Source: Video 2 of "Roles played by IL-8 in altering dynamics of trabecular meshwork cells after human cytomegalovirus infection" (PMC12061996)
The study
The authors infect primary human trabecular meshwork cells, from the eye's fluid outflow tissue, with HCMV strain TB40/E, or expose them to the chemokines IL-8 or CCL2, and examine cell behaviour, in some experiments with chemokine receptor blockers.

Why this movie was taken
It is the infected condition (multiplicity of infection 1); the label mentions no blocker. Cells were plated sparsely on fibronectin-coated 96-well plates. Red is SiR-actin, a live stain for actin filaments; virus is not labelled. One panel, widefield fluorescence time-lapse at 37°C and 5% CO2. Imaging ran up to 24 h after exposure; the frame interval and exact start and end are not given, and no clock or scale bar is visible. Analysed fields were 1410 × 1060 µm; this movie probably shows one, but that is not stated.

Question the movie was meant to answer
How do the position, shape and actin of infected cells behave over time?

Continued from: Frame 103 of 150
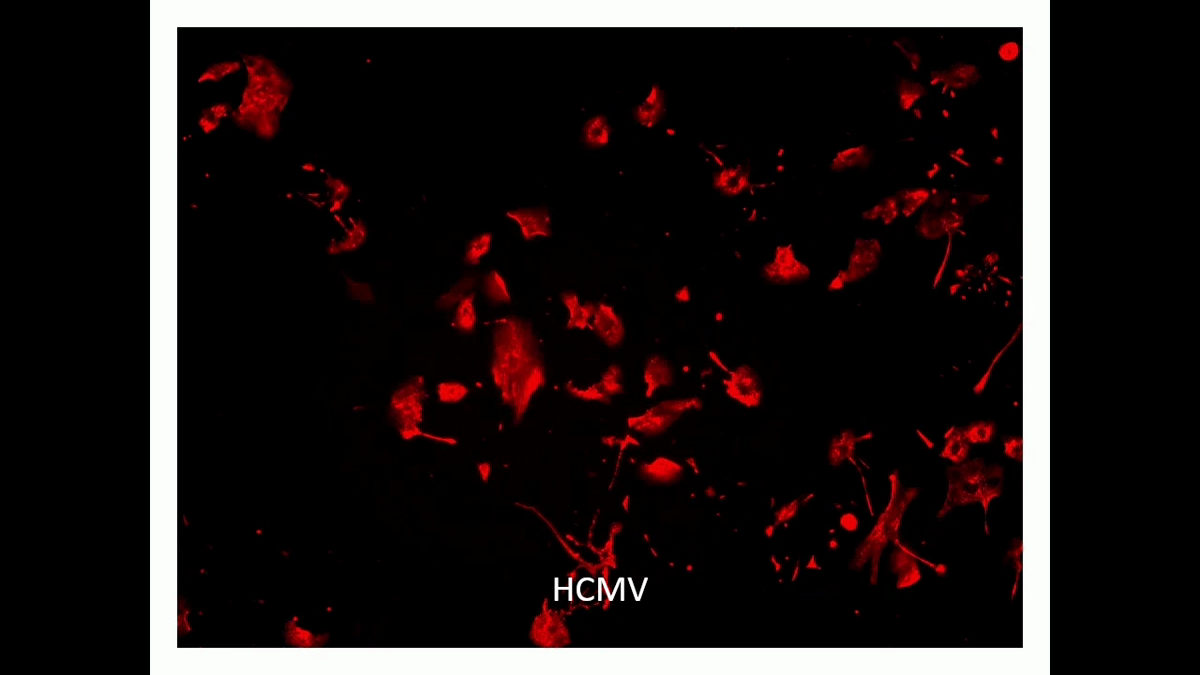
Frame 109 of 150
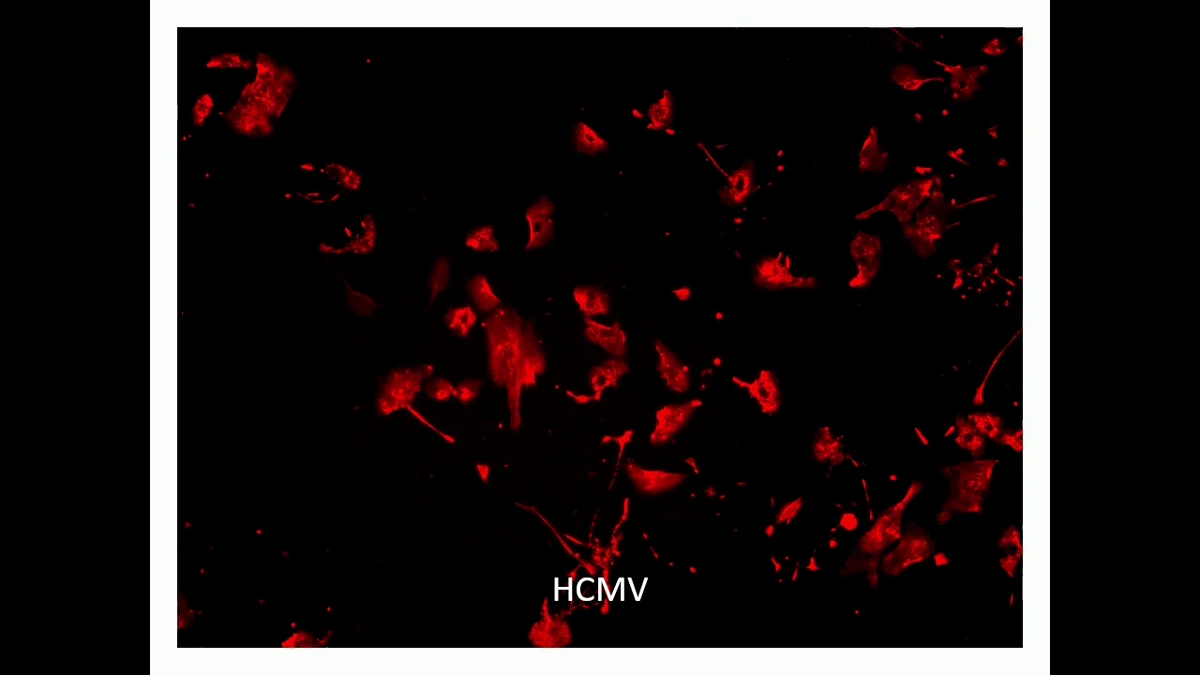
Division and tail-driven migration continue together. The neighbour of the parallel-bundled cell that compacted earlier is now two small touching bodies, so its compaction was probably mitotic, though cytokinesis cannot be called complete. The bright sphere in the top-right corner is gone; a small speckled cell lies close by and another touches the edge, which fits division and respreading, but a daughter could be partly out of view. The round body at lower right still has not changed, further weakening mitosis there.

The parallel-bundled cell has again drawn its lower end into a tail while its body broadened, so its earlier withdrawal did not mean lasting release; probably the rear re-anchors repeatedly. Below the centre, a compact bright cell flattened into a triangle without visibly dividing, so compaction can also be reversible contraction. At right, one cell resorbed a long tail cleanly against its neighbour, while the branched lower-right cell lost an arm whose tip stayed on the fibronectin.

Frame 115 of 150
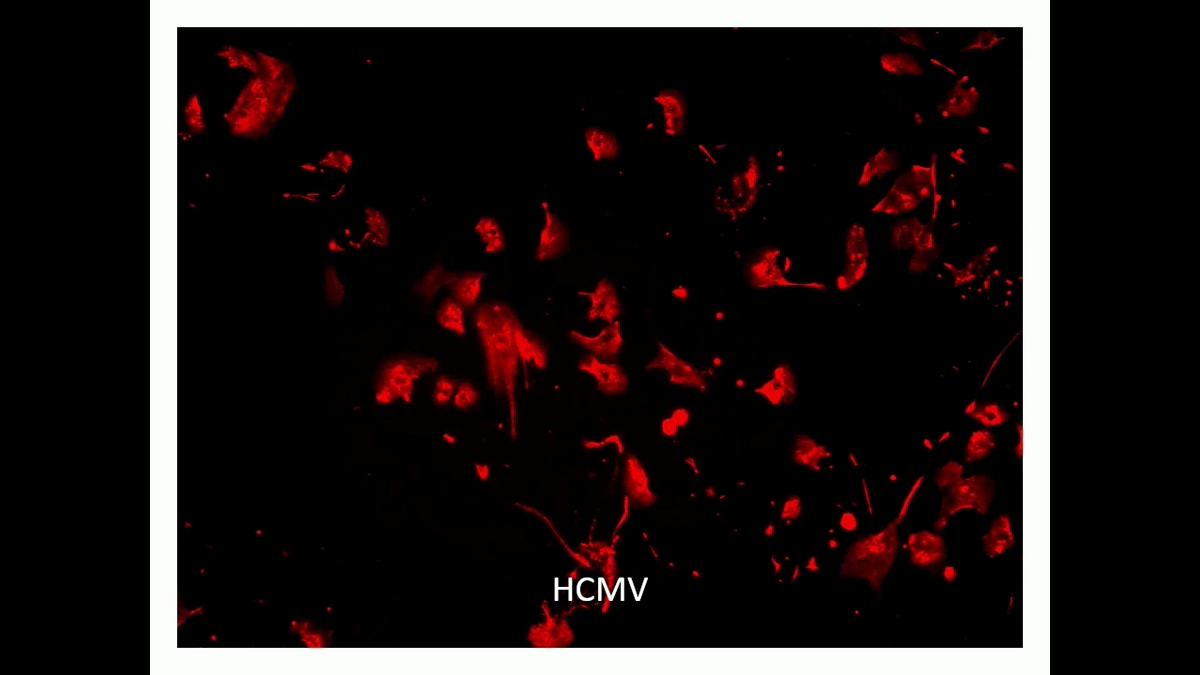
Mitosis and crawling still overlap. The ragged, spread cell below the centre is now two bright touching spheres, probably in cytokinesis, having rounded and cleaved within one image step. The small touching bodies beside the parallel-bundled cell now show a clearer gap and broader margins, which strengthens the case that they are daughters. The round lower-right body remains static.

Their neighbour pulled in its long tail and broadened, leaving a tip behind, so that anchor outlasted the tail. The parallel-bundled cell narrowed while its tail lengthened and thinned, and a side lobe stands apart; its bundles are distinct again, probably because stress fibres reassembled or realigned under tension. Upper right of centre, a ring-shaped cell lost most of its tail and became a speckled arc, which could be strong retraction or early breakdown.

Contacts remain brief: the lower-right neighbours separated, one keeping a long process and the other becoming compact. The triangular cell beneath the dividing one narrowed into a spindle alongside the star-shaped cell's arm, perhaps guided by it.

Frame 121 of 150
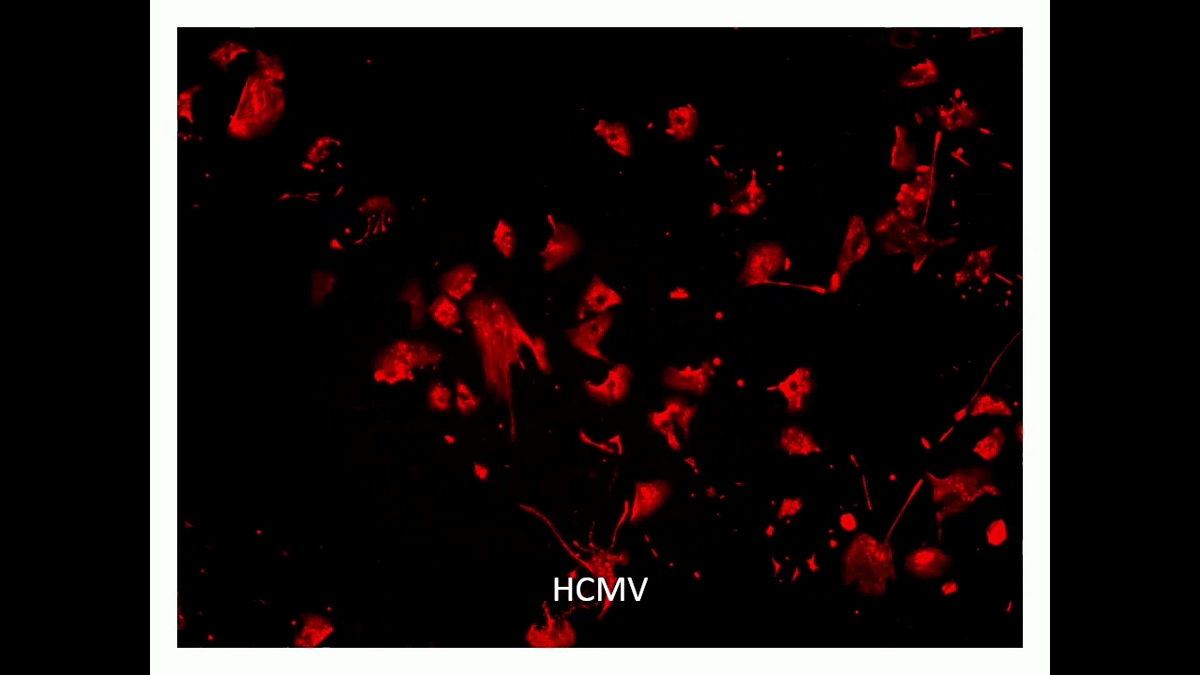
The newest daughters are re-adhering: below the centre, the two touching spheres have become a ragged, many-armed patch. This supports late cytokinesis and argues against death, although the two cells still overlap too much to confirm full separation. At the lower right edge, a spread cell has compacted into a bright, smooth oval, perhaps entering mitosis; contraction or death would look the same. The round body nearby remains static.

Other cells are rebuilding broad fronts. In the central stack, the crescent-shaped cell spread into a triangle, probably by actin polymerization along its margin. The speckled arc upper right of centre gathered into a compact, branched body, making breakdown less likely, though small pieces remain around it.

Rear tethers persist meanwhile. The lower-right tailed cell rounded its body while its tail thinned, consistent with pulling against a held tip. At upper left, a compact cell trails several fine threads, probably retraction fibres. The parallel-bundled cell's side lobe, which I described as standing apart, appears connected by a thick arm, so it may be a branch or an adhering neighbour.

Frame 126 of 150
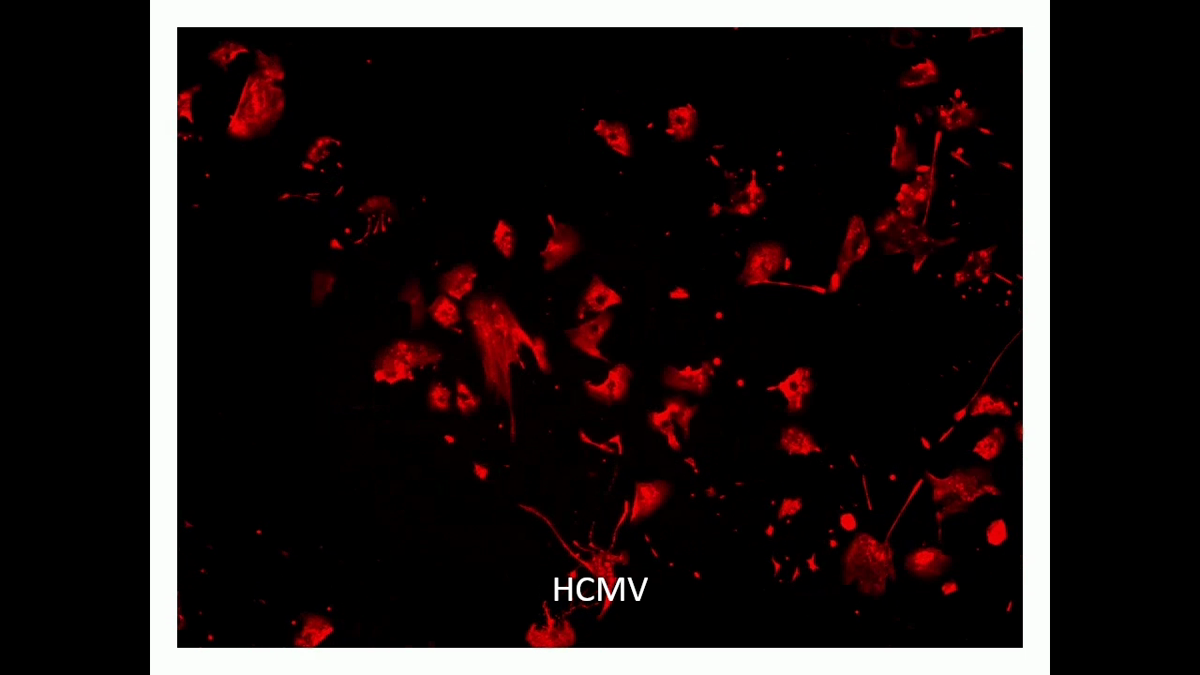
The cells show no resolvable change: cell outlines, tails, actin bundles and even small shed fragments keep the same shape and place. This is almost certainly one time point held over several frames rather than a pause in behaviour, because living cells would not all stop ruffling and crawling at once, and these same cells divided or retracted between earlier images. The stillness therefore says nothing about adhesion strength, actin turnover or an effect of virus.

The open questions stay open. The bright, smooth oval at the lower right edge could still be entering mitosis, contracting or dying, and the many-armed patch below the centre has not yet resolved into two clear daughters. The parallel-bundled cell still has its thin tail and thick side arm, so whether that tail will release, snap or re-anchor cannot be judged here.

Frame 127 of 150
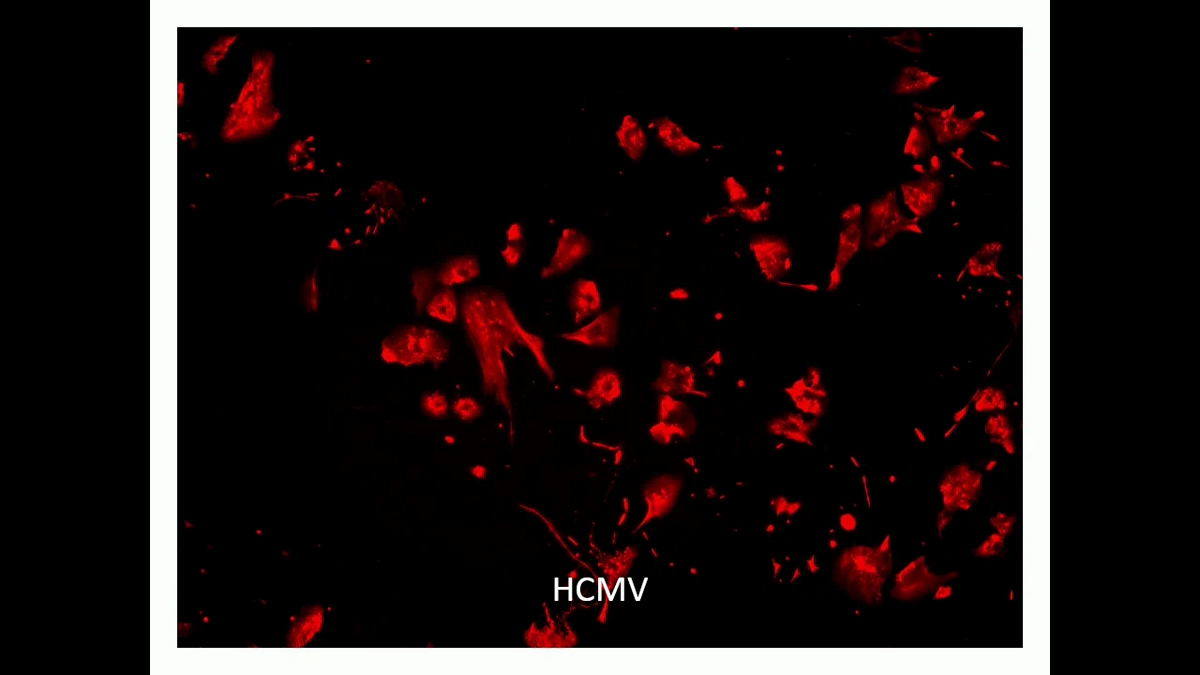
The cells are again letting go of long processes and rebuilding compact or broad bodies. At lower right, the tailed cell drew in nearly all of its thin tail, leaving no obvious tip, so its anchor probably released or the tail was resorbed. Its rounded neighbour flattened into an angular, spread shape without visibly dividing, so that rounding was reversible. By contrast, the star-shaped cell's right arm broke into pieces that stayed on the fibronectin.

The smooth oval at the lower right edge has become a ragged, two-part body. This fits division followed by respreading, although one cell reattaching would look similar. A compact cell just right of the parallel-bundled cell is pinched into two lobes, possibly in cytokinesis, and the earlier pair on its left is now clearly two separate cells, supporting division there. The many-armed patch has smoothed into a crescent with two bright lobes, so its separation is unproven.

The parallel-bundled cell's side arm lengthened and tapers continuously from the body, which favours a branch over an adhering neighbour.

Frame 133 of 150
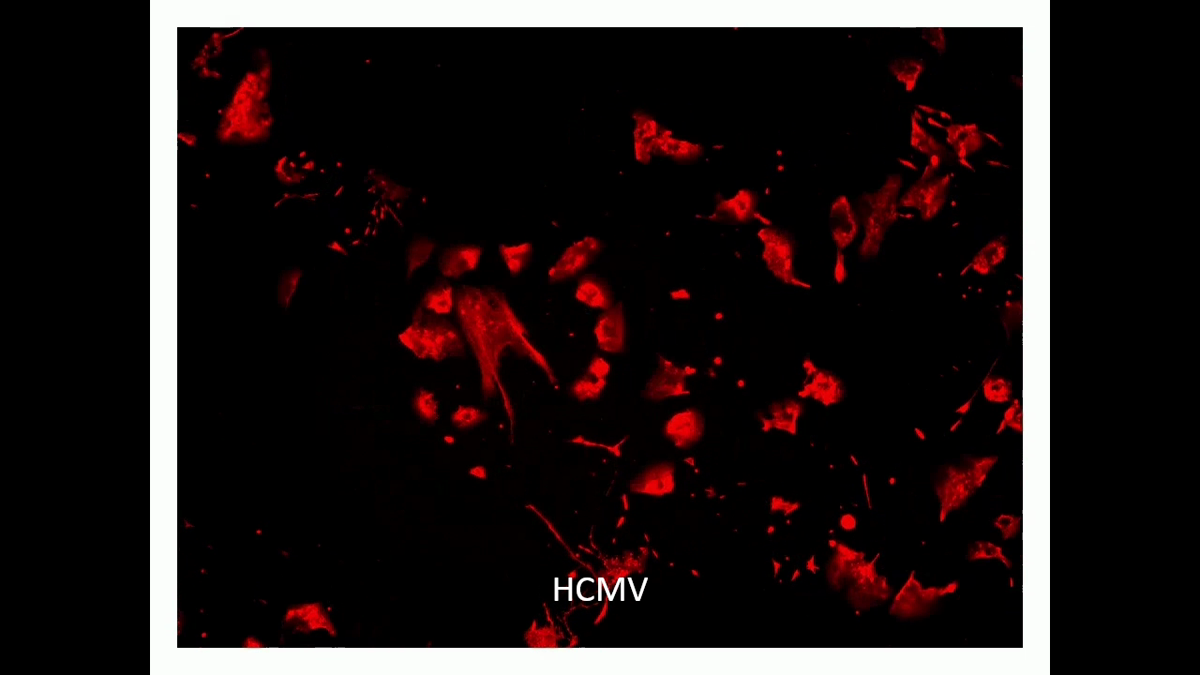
Cells are consolidating and re-forming contacts, and the divisions suspected last time now have opposite outcomes. At the lower right edge, the ragged two-part body has become two separate cells, which strengthens mitosis there. The pinched cell beside the parallel-bundled cell is now a single wedge, so that pinching was more likely a shape change than cytokinesis. Below the centre, the two-lobed crescent has become one smooth, bright body; my confidence in cytokinesis there was too high, as failed division, daughters fusing again or overlapping, or a single cell that never divided would all fit.

The parallel-bundled cell keeps both arm tips in place while the notch between them widens, as expected if actomyosin pulls between fixed adhesions. Next to it, the triangular cell resorbed its pointed arm without leaving a tip. Further right, another cell elongated along its shortened tail. The top-centre pair has touched again, so separation after division is not lasting here.

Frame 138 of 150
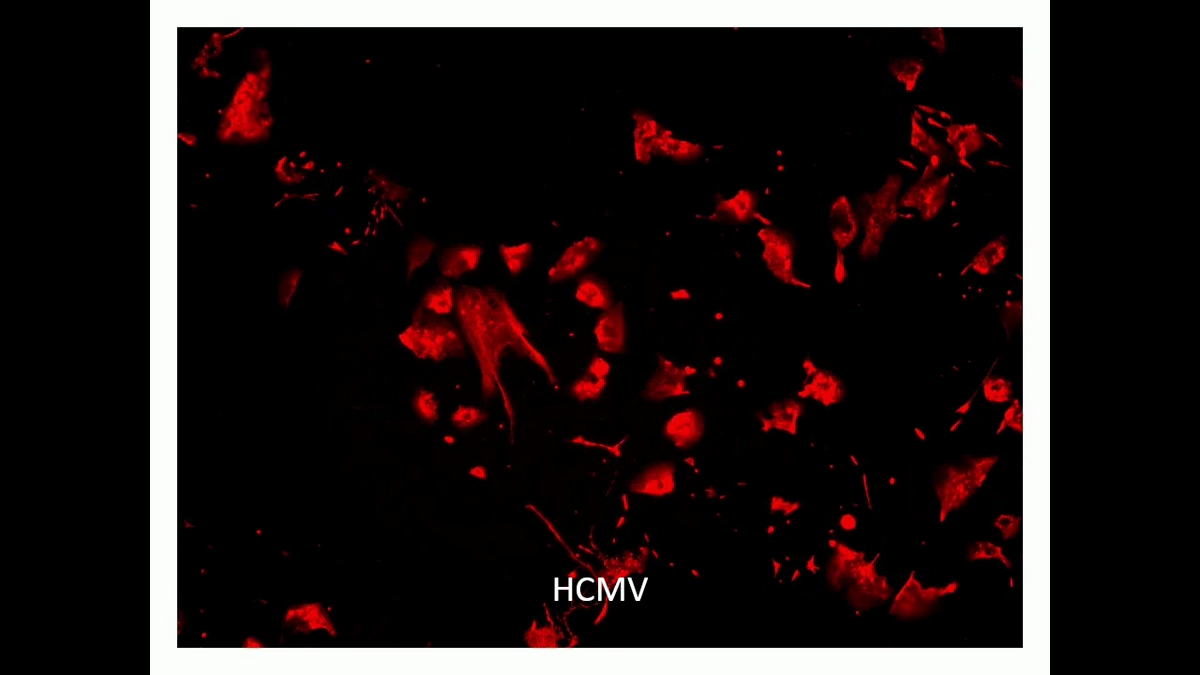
The cells show no resolvable change: even the cell margins, the two arms of the parallel-bundled cell and the smallest shed pieces match the previous image. As before, this is almost certainly one time point held over several frames, so it cannot be read as settling, firmer adhesion or a late effect of virus.

The single bright body below the centre, where I had expected two daughters, therefore remains unexplained, and the top-centre pair's renewed contact cannot yet be called brief or lasting. Whether the parallel-bundled cell will release one of its arms or keep pulling between both also needs a new time point.

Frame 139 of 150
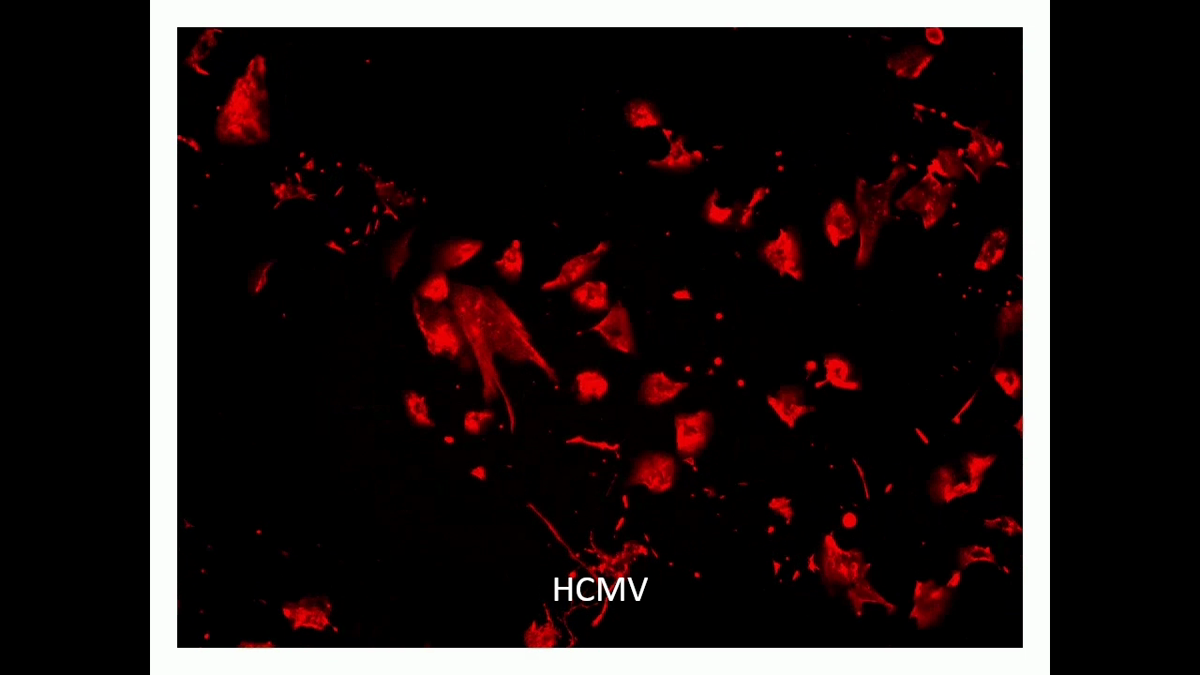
The cells have resumed moving, and several now free their rear ends cleanly. Right of centre, a cell resorbed a club-ended tail without leaving its tip behind, while its neighbour pulled in a shorter tail and became triangular; probably the adhesions let go before the membrane tore. Shedding continues too: a ragged cell below them curled into a ring-like body, and its protruding knob now sits apart as a small sphere.

The top-centre pair has separated again, so its renewed contact was brief. Just right of it, one two-armed cell has become a bright crescent and a slender piece with faint actin between them. Division is possible, but a stretched cell or severed arm would look similar.

The parallel-bundled cell still pulls between two nearly fixed arm tips. Beside it, the triangular cell has re-extended a pointed arm, so its earlier withdrawal was temporary. The single body below the centre became squarer but still shows no second daughter, weakening division further.

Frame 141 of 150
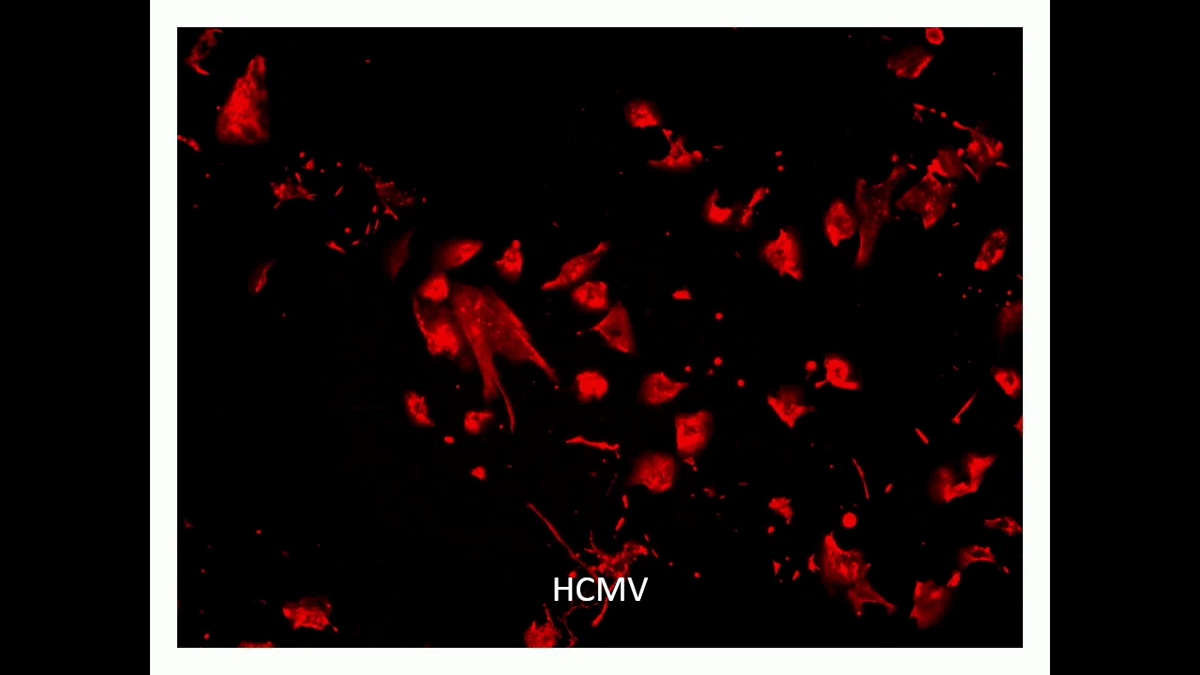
The cells show no resolvable change: the two arms of the parallel-bundled cell, the margins of its neighbours and even the scattered shed fragments keep the same shape and place. This is again almost certainly one time point held over several frames, so it says nothing about adhesion strength, actin turnover or a late effect of virus.

The questions from the last image therefore stand. The bright crescent and slender piece beside the top-centre pair could still be two daughters, one stretched cell or a cell with a severed arm. The small sphere beside the ring-like cell at right cannot yet be told apart as a shed piece or a knob still joined by a strand too thin to see. Whether the triangular cell's re-extended arm holds, and whether the parallel-bundled cell releases either anchor, also needs a new time point.

